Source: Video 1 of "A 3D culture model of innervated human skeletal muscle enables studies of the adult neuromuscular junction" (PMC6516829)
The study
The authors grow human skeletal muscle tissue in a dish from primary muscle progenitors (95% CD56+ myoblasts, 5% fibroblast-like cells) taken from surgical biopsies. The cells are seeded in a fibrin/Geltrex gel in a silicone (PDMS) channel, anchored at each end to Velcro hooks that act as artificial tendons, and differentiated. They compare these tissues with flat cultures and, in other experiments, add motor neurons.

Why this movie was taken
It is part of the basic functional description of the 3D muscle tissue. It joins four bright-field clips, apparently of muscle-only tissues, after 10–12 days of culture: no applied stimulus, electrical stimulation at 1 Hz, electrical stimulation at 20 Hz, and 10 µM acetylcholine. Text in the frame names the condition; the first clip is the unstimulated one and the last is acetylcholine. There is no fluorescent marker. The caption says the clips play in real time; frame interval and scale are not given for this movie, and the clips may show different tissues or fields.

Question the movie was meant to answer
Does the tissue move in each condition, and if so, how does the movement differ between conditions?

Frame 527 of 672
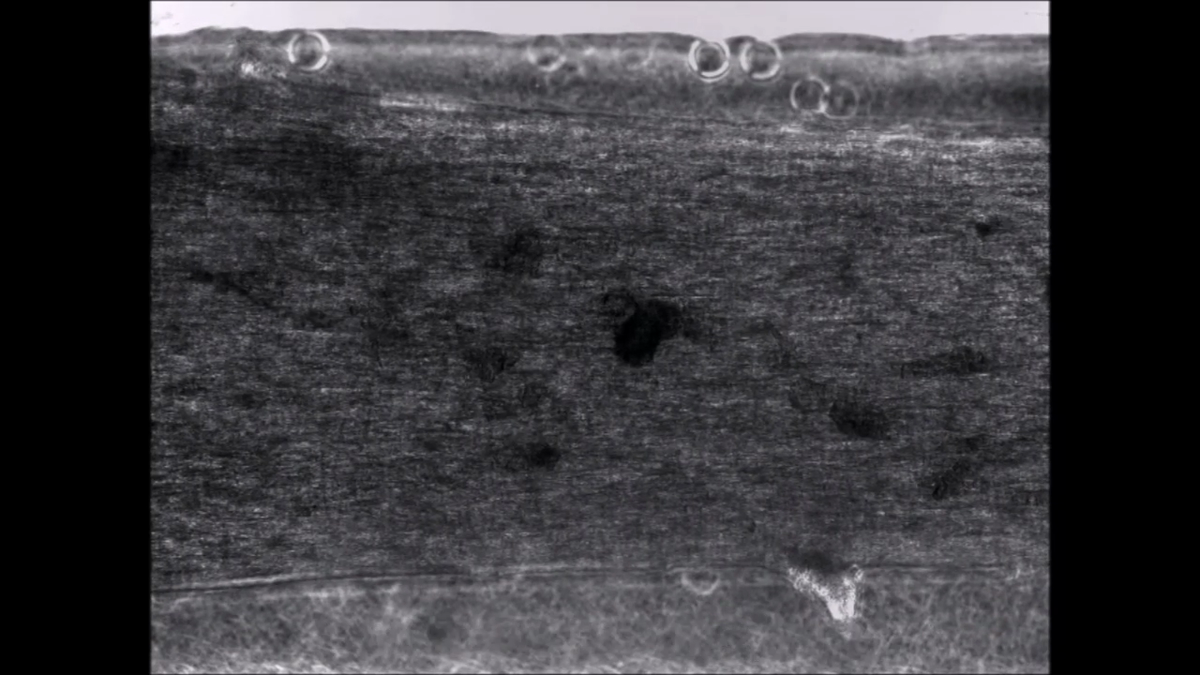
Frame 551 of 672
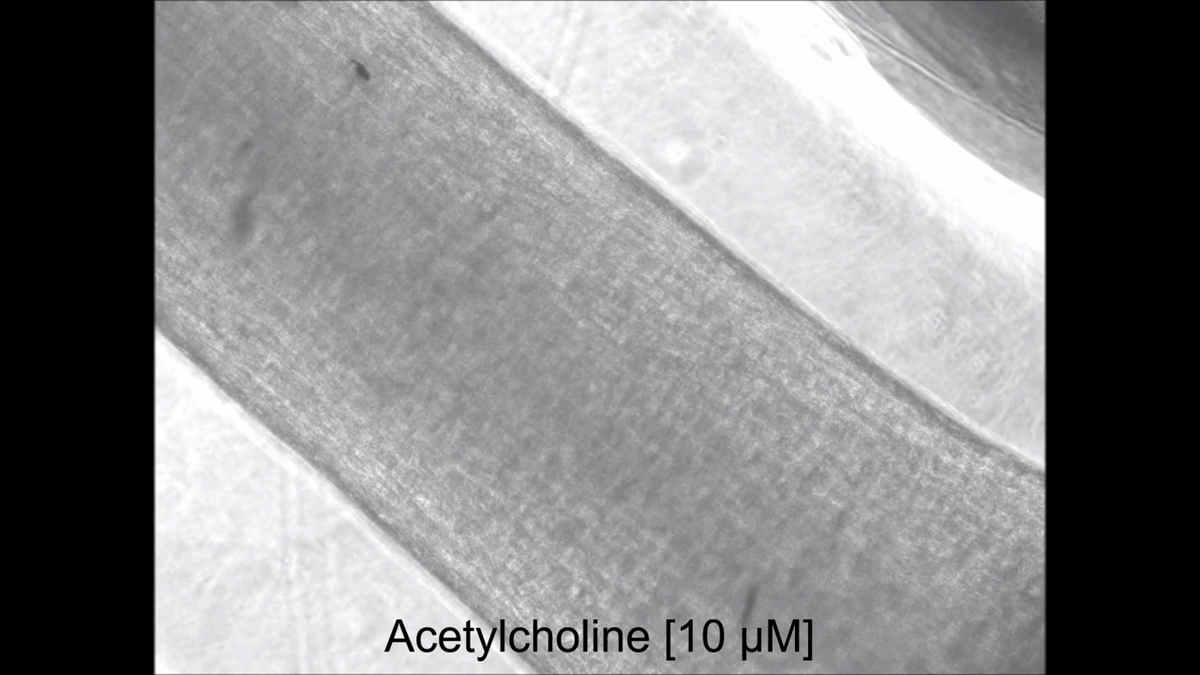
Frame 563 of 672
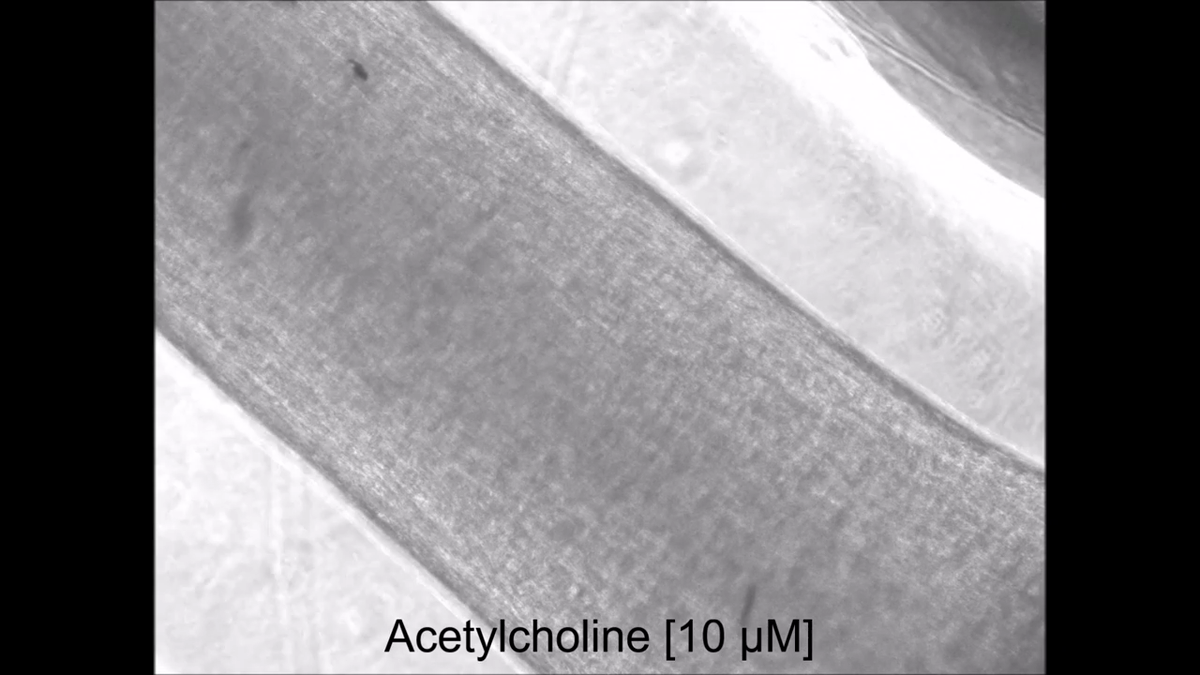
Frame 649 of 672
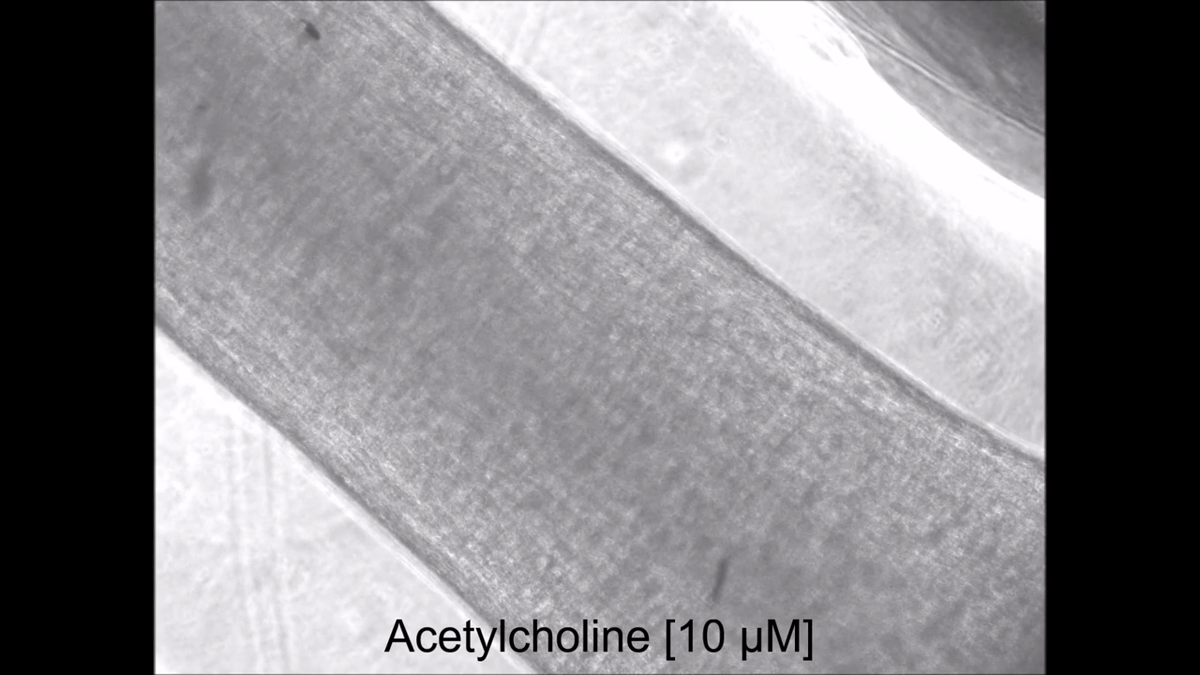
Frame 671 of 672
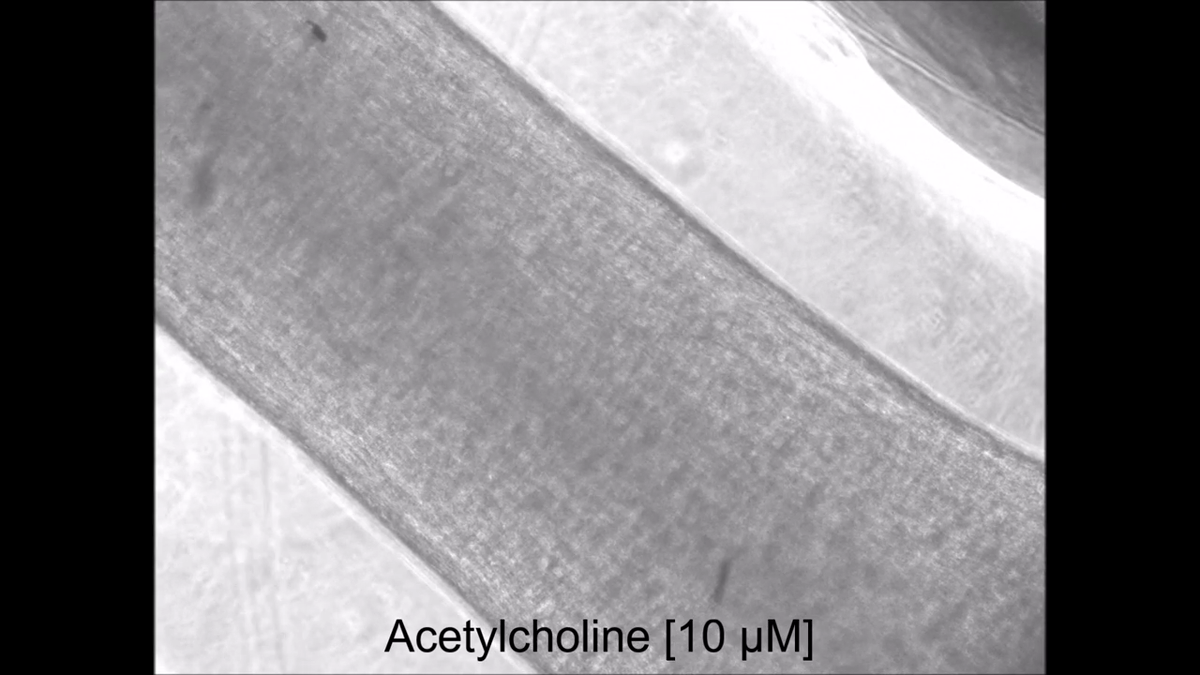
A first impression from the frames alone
The visible segment is stretched while the strip contracts to acetylcholine. Seen: specks nearer one end travel farther, so the segment lengthens by about 3% and loses a little from about 627. Contraction should shorten active muscle. Inference: stronger or earlier shortening outside view may stretch weaker or later-activated myotubes here. Uneven drug arrival, receptor density or cross-section could cause this. Such stretch during activation resembles an eccentric load within the tissue. Depth changes could mimic a small strain.

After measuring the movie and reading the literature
One muscle segment stretches while the strip contracts
In one of three filmed lab-grown human muscle strips given acetylcholine, the piece in view was pulled along and stretched by about 3% instead of shortening, probably because tissue out of view contracted harder.

What could not be tested comes first: no clip shows the whole strip, its anchors, calcium in this strip, or a vehicle control. The cause of the stretch is therefore inferred.

A strip of muscle held at both ends cannot shorten everywhere: if one part shortens, another must give. The first reader noticed that specks in the acetylcholine clip spread apart as the strip was pulled to the upper left. This is real in that one strip. Speck separations rise 2–4%, but the two upper-left specks differ by 15 px at the same position along the strip, so I did not rely on them. Matching over 500 texture patches to frame 553 gives no strain at 561, 2.8% lengthening at 603 and 3.3% at 627–641, with 97–99% of patches lengthened, and 3.1% at the last frame. The chamber wall moves about 1 px.

The stretch is larger on the inner side and toward the lower right, and the ends rotate differently, so the strip also changes its bend. Bending explains much of the difference between sides, not the mean. A magnification change would enlarge the width equally, which is not seen. Focus blurs at 573–601 and largely recovers while the stretch stays. Some facts point the other way: the lower-right to upper-left sharpness ratio does not fully return, the strip narrows less than a stretched solid should, and the first 5–6 px of pull bring almost no strain. A small tilt may contribute; the 15 degrees needed for the whole effect is unlikely.

The same measurement finds shortening elsewhere. In Video 3, a calcium-reporter strip given the same dose shortens by about 5.4% and widens by about 5%; Video 10 shortens by about 2% in both doses. So a stretched field occurs in 1 of 3 muscle-only acetylcholine fields and is not the rule. Video 3 still fits the mechanism: its right edge is dragged about 61 px and the left about 13 px, so if the far anchor holds, tissue out of view must lengthen. The 1 Hz twitch moves tissue about 4 px with almost no strain.

Best reading, about 70%: tissue beyond the upper-left border shortens more and stretches the part in view. 'Eccentric load' needs the stretched fibres to be active, which is not shown. Receptors, drug arrival and thickness are equally open; Video 3 shows the rim responding before the core, but that is across the strip, not along it.

The paper calls the response a tetanus and scores contraction as pixel movement of three regions (Fig 3C), which cannot tell shortening from stretch. Uneven strain in fixed-end contraction is established in native muscle. This is one new instance of a known effect, mainly a caution about displacement readouts.

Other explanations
1) In-plane bending change: real (rotation 2.3 to -0.15 deg) and explains much of the side-to-side difference, but gives no mean strain on the midline, where strain is about +3%; the outer band is +2.0%, though sampled over only part of its length. 10% as sole cause.
2) Out-of-plane tilt flattening: 3.4% would need about 15 deg, about 235 px of depth across the field. Against: texture sharp at both ends and the same patches match before and after. For: defocus at 573–601, sharpness ratio not fully restored (1.87 to 2.2–2.6), weak narrowing. 12% as main cause; a partial share is not excluded.
3) Magnification/focus change: would enlarge the width equally; not seen. <3%.
4) Drug-addition flow or a slipping anchor: whole-frame disturbance at 555–565 marks possible addition; displacement is kept for about 70 frames with the wall still. About 5%; no vehicle clip to test it.
5) Tracking error: over 500 patches agree, residual 1–2 px against a gradient of about 30 px. Excluded.

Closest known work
Nearest opened: PMC7235410 (passages): fixed-end contraction of mouse tibialis anterior; sarcomere lengths non-uniform, and at the longest muscle length the shortest sarcomeres are elongated by 1.9% during the plateau. Same: internal lengthening with fixed ends. Differs: native muscle, sarcomere scale, electrical stimulus.
PMC6189036 (passages): mid and distal sarcomeres of mouse tibialis anterior shorten by different amounts on activation. Same: uneven axial strain; differs: no stretched region in the passages read.
PMC9911700 (abstract only, a check, not opened): light-induced local contraction in fibroblast microtissues with strain monitoring; closest engineered analogue, different cells, imposed local stimulus.
PMC4821266, PMC7487973: search abstracts only.
Left as new: a tissue-scale segment of one ACh-stimulated engineered human muscle strip lengthening about 3%. Four searches on this found no report; a limited search.

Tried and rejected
First local-strain script omitted the identity term (values near -50%); corrected in a check. Width from edges: one usable position, 430 to 426 px (-1%); others hit an inner line or frame border, not used. First 20 Hz/1 Hz runs included black borders; redone in a check. In 20 Hz tissue moves about 100 px and matches fall to NCC 0.2–0.3, so no strain is claimed. Checks returned no output; leaner rerun in a check omitted Video 6. Per-column strain in a check is noisy and unused, and its Video 3 frame 276 fit (12 of 34 patches) is rejected.

